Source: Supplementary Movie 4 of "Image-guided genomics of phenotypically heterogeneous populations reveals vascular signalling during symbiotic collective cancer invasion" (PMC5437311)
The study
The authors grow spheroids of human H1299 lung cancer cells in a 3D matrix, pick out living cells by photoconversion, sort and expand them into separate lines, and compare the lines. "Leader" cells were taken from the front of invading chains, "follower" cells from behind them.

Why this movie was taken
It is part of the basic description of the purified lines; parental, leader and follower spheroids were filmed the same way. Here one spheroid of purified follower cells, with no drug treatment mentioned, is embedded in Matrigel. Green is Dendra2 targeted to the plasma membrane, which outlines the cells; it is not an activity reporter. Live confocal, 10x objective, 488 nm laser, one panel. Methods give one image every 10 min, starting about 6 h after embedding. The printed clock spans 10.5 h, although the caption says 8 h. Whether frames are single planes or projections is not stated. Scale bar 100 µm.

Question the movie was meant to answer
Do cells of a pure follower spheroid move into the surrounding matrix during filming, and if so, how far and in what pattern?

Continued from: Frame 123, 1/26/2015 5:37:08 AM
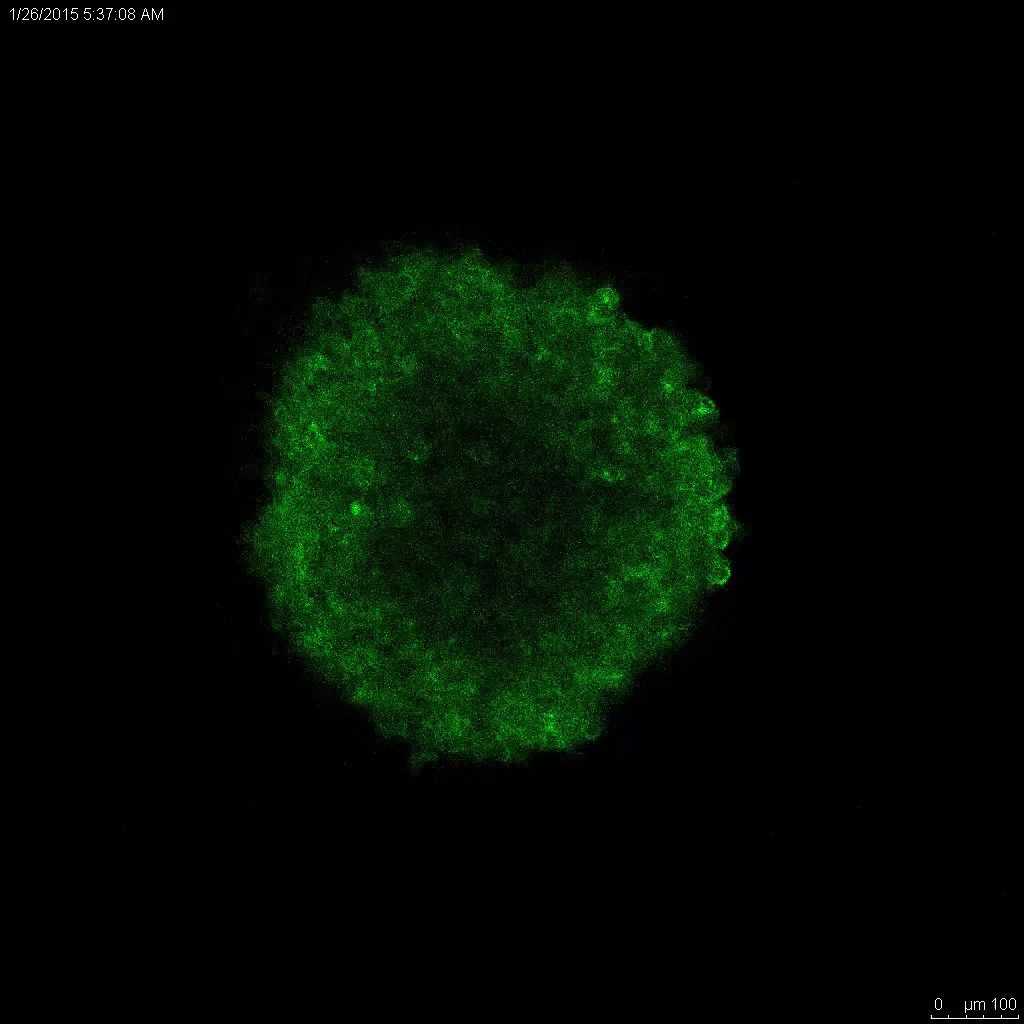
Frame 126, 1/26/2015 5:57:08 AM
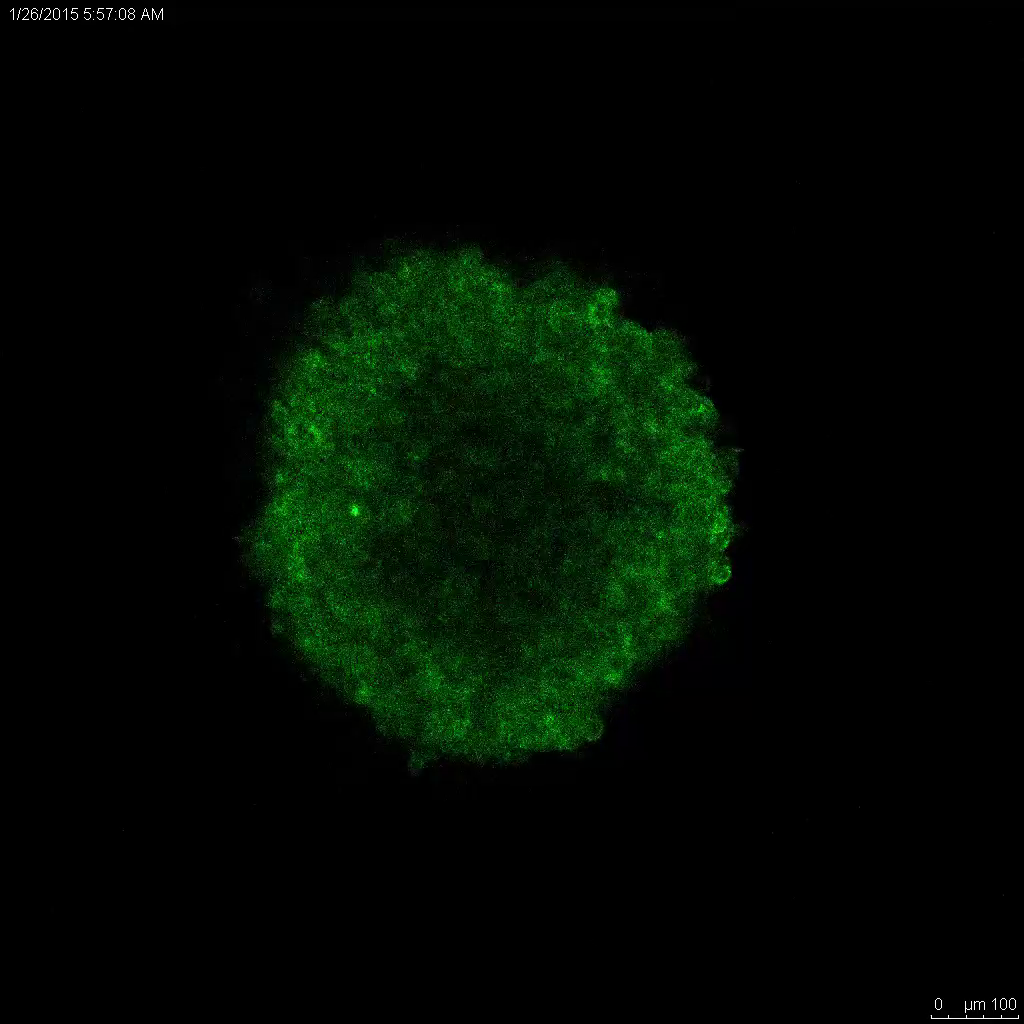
Over the last 20 minutes the follower cells hold their cohesive arrangement, and the margin advances less than 1 µm on average, too little to judge in so short a time. The blunt stub neither lengthens nor gains a cell body, so it still has not become an invasive strand. The compact spot inside the ball stays in place. Rim cells still change shape: the ring-like cell at the corner broadens into a less regular outline, perhaps two overlapping cells. Faint spikes on opposite flanks reach only about 10–15 µm; they have lasted about an hour in roughly the same places, so they could be short protrusions, but no cell follows them.

Over 10.5 hours, the ball has widened by about 40–50 µm per side, mostly as a broad front and without visible chains or escaping cells. For about the first six hours tissue inside moved outward along with the rim, as expected of relaxation or growth of the whole mass; later the inside nearly stopped while the edge crept on, so limited rim spreading or loosening probably contributed more. These followers can round up and probe, but in this spheroid they did not build sustained, path-opening invasion. Whether they lack protrusion, traction, matrix digestion or leader signals cannot be told from membrane Dendra2.

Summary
Rim cells can enter Matrigel only if they grip it, protrude, pull and open space, while adhesion to neighbours holds the group together. In this follower spheroid, cohesion prevailed. At 7:27 PM the ball was about 480 × 500 µm with a scalloped, strand-free edge. By 10:07 PM the rim had loosened into many rounded cells and moved outward. The outline reached about 535 × 560 µm by 1:07 AM, 565 × 580 µm by 4:07 AM and 575 × 600 µm by 5:57 AM. Its edge slowed only modestly, from about 5 to 3–4 µm per hour. Until about 1:30 AM tissue inside moved outward too, more with distance from the core, which favours widening of the whole mass. After that the inside nearly stopped while the edge crept on, so later gain was mostly at the surface or partly dim, out-of-focus tissue. Individual cells rounded, bulged and settled back but stayed attached; one went from sphere to two lobes to two touching rings by 10:07 PM, probably a division. One thin process extended from about 1:57 AM, turned and forked between 3:27 and 3:47, and was a short, blunt stub by 5:37. No cell body followed it along a track. Relaxation, flattening and growth probably all contributed.

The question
The follower cells did not visibly invade as chains or single cells. Their margin moved outward about 40–50 µm per side in 10.5 h by the printed clock, as a broad front. The 7:27 PM, 1:07 AM and 5:57 AM frames show this, and the 1:57–5:57 AM frames show the only longer process, which reached about 50 µm from its notch and about 35 µm beyond the adjoining rim at most, and formed no strand. The paper's leader-cell movie, whose printed clock runs over the same night, shows the contrast: strands are present from its first frame, many later extend well over 100 µm, and its outlined area nearly triples while this ball's rises about 40%. The present movie answers clearly for chains, but only partly for motility: outward displacement need not be migration, fading Dendra2 could hide thin late protrusions, and the imaged depth is unstated. One spheroid of each line, possibly imaged at different depths, cannot show why invasion is absent.

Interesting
1. The ball may widen faster than division alone would allow. Its outlined area rises about 36–42%; if depth rose equally, volume would rise about 60–70%, implying doubling in roughly 14–16 h, probably quicker than usual for H1299. Later work from this system does describe followers as highly proliferative, with leaders about 70% slower [PMC5991406], so growth could supply much of it. Flattening or loosened packing is likely too (moderate confidence; focus could contribute). Full z-stacks, nuclear tracking and a division blocker would test it.

2. Rim cells repeatedly round up and then settle back or shrink without leaving. At least one looks like a division; others could be death or weak matrix adhesion (rounding itself: high confidence; the division: moderate; other causes: low). A histone marker with a caspase reporter would separate division from death, and integrin-activating antibody would test adhesion.

3. The thin process lasts hours, turns and forks, but becomes a stub without a following cell. It may be a probe lacking traction or matrix digestion, or merely a tether (low confidence). A complete inability to protrude is unlikely, since the paper describes dynamic lamellipodia in followers plated in 2D. Actin imaging, fluorescent matrix or beads, and a degradable-matrix reporter would show whether it pulls or digests; adding a few leader cells would test for missing guidance.

